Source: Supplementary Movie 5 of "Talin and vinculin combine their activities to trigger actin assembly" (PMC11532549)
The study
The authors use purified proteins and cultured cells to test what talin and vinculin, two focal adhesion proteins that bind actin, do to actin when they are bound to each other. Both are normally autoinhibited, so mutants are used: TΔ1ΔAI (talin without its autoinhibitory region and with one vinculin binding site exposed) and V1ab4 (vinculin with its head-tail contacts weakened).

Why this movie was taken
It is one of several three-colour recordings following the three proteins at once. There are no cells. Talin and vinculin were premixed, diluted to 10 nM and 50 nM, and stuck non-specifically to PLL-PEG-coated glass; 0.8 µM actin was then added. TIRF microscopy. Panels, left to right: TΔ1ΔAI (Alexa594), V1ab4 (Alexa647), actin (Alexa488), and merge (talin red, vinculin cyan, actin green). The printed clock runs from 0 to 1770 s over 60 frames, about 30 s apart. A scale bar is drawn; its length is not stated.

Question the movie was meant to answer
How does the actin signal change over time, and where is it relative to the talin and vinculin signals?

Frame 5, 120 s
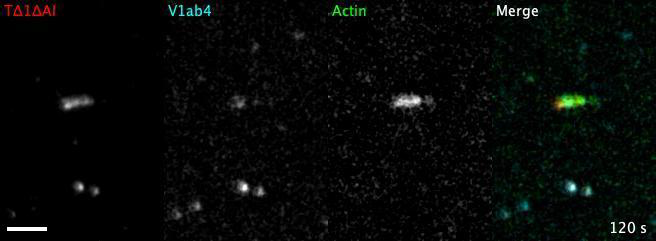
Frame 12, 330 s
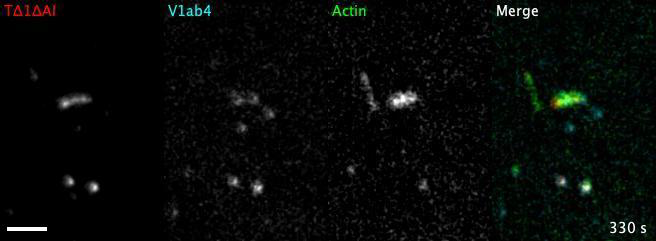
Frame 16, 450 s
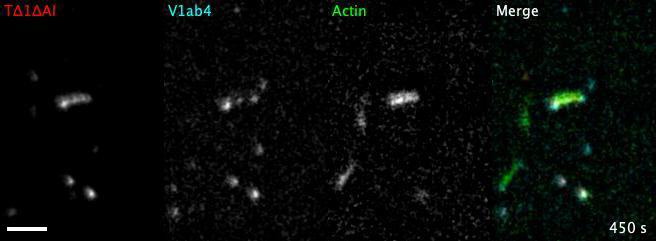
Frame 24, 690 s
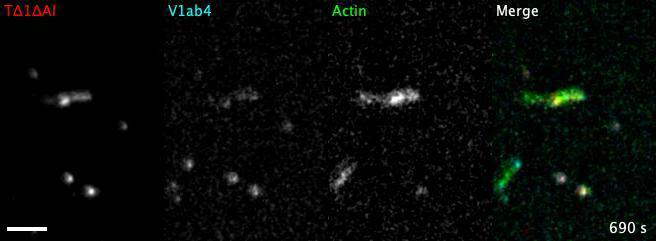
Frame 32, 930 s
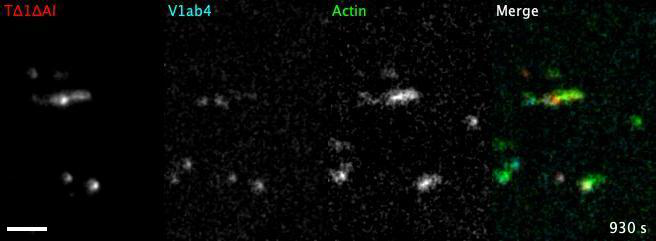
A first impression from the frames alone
Long hold between actin recruitment and filament outgrowth at one complex. Frames: actin rises on this talin–vinculin spot at 270–330 s and stays compact for about eight minutes. It roughly doubles near 810 s, then a streak with talin at its base appears by 870–900 s and lengthens steadily. Neither protein increases in step with the second rise. Established: vinculin has been reported to nucleate filaments with capped barbed ends and to slow barbed-end growth. Inference: the complex may store a blocked nucleus and then release it, so recruitment and elongation would be separate, gated steps. Alternatives are actin monomers bound without a nucleus, or capture of a ready-made seed at 810 s.

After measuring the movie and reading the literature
Talin–vinculin spot holds actin before filament grows
A spot of talin and vinculin picks up a little actin, holds it without growth for about eight minutes, then becomes the base of a steadily growing filament, which is the event the authors published this movie to show.

Talin and vinculin are adhesion proteins that bind actin. In this cell-free movie one spot holding both takes up actin, keeps it compact, and later becomes the base of a growing filament. The first reader suggested a stored, blocked nucleus.

The wait is real in this one event. Actin rises at 300-330 s, stays flat over frames 12-26, and rises sharply at 810 s; a neighbouring talin-vinculin spot never gains actin. The streak lengthens roughly linearly, with an extrapolated start at 769-828 s. Talin does not step at 810 s.

The sharp rise needs no second recruitment. It equals about 5.8 px of filament, and the later growth rate predicts 4.8 px per interval. It looks like the first frame of free growth. Release of a capped barbed end is the simplest cause, but no experiment here marks that end, and a gate cannot be told from chance uncapping.

Two things complicate the start of the wait. When actin first arrives, talin on the spot more than doubles and vinculin rises by a third, while the neighbour does not rise. Elsewhere in the field a compact particle with all three proteins appears within one frame at 750 s and does not grow. The held actin may therefore have arrived ready-made. Against making this a rule, Movie 4 shows only a slow talin increase and Movie 6 none, so the abrupt rise is in 2 of 4 spots measured. The spot also jumps in the release interval, but an earlier jump released nothing.

None of the three other movies opened repeats a long compact hold; they show prompt growth, filament capture, and a paused filament.

The finding is the paper's own. Figure 4B shows this spot with arrowheads at about frames 11 and 28; Figure 4E gives 18 delays with a half-time of 147 s, and the model is nucleation, capping, release. A wait this long is expected in about 9% of events at that rate.

What remains open is where the held actin came from and how much there is. The authors estimated ten subunits. The held signal here equals about 6 px of filament, probably well over a hundred subunits. That figure is weak: the scale bar is unstated, two ways of scaling disagree about twofold, and the pixels are display-scaled. It is a question for the raw data. The hold itself is already reported and is scored low.

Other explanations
1. An actin-bearing talin-vinculin particle lands on or merges with the spot at 300-330 s and is later uncapped (about 40%; concerns the origin of the actin, compatible with the main explanation). For: talin x2.3 and vinculin x1.3 in step with actin; a ready-made three-protein particle is seen to arrive at 750 s elsewhere. Against: bound actin could itself draw in more talin-vinculin; Movie 4 shows no such step (talin 63±8 to 80, gradual) and Movie 6 none (65 to 65).
2. Actin-only seed captured at about 810 s (about 10%). For: abrupt rise, coincident jump, 30-s frames. Against: free growth predicts the size of the rise; a slight rise at frame 27 precedes it.
3. Monomers held without a nucleus (about 10%). Against: held signal equals about 6 px of filament, subject to display scaling.
4. The jump at 810 s frees the end (about 15%). For: same interval. Against: an earlier jump released nothing; with two jumps a chance match is plausible.
5. Drift, focus, bleed-through, bleaching, splice (under 3%). Against: neighbour flat in actin, no break in frame differences.

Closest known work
PMC11532549 (opened): the source; same event, same explanation, delay quantified in 18 events. It also cites the earlier finding that the vinculin tail caps barbed ends and nucleates. Left as new: only the arrival of extra talin-vinculin with the actin, in one held spot. PMC12674126 (opened at passages): villin nucleates and caps the barbed end of an actin trimer; same idea of a capped nucleus, different protein, a structure. PMC3635976 (abstract only): simulations of vinculin binding and capping actin; no delay. PMC4506460 (opened; no match for vinculin).

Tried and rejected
Drift: removed with the neighbour spot; jumps remain. Bleed-through: neighbour has talin but no actin. Slow growth in the hold: actin slope not different from zero, although talin drifts up (p=0.003) and vinculin down (p=0.0002) during it. Protein step at 810 s: none in talin. Talin step at actin onset as a general feature: rejected, 2 of 4 spots. A first Movie 4 trace with an aperture on the spot missed the visible growth; repeated with a larger box, which registers it (6 to 35). Agreement of growth rate with a 5-µm bar: not kept as support, because the paper's low-salt rate (about 5 per µM per s) implies about half that scale.

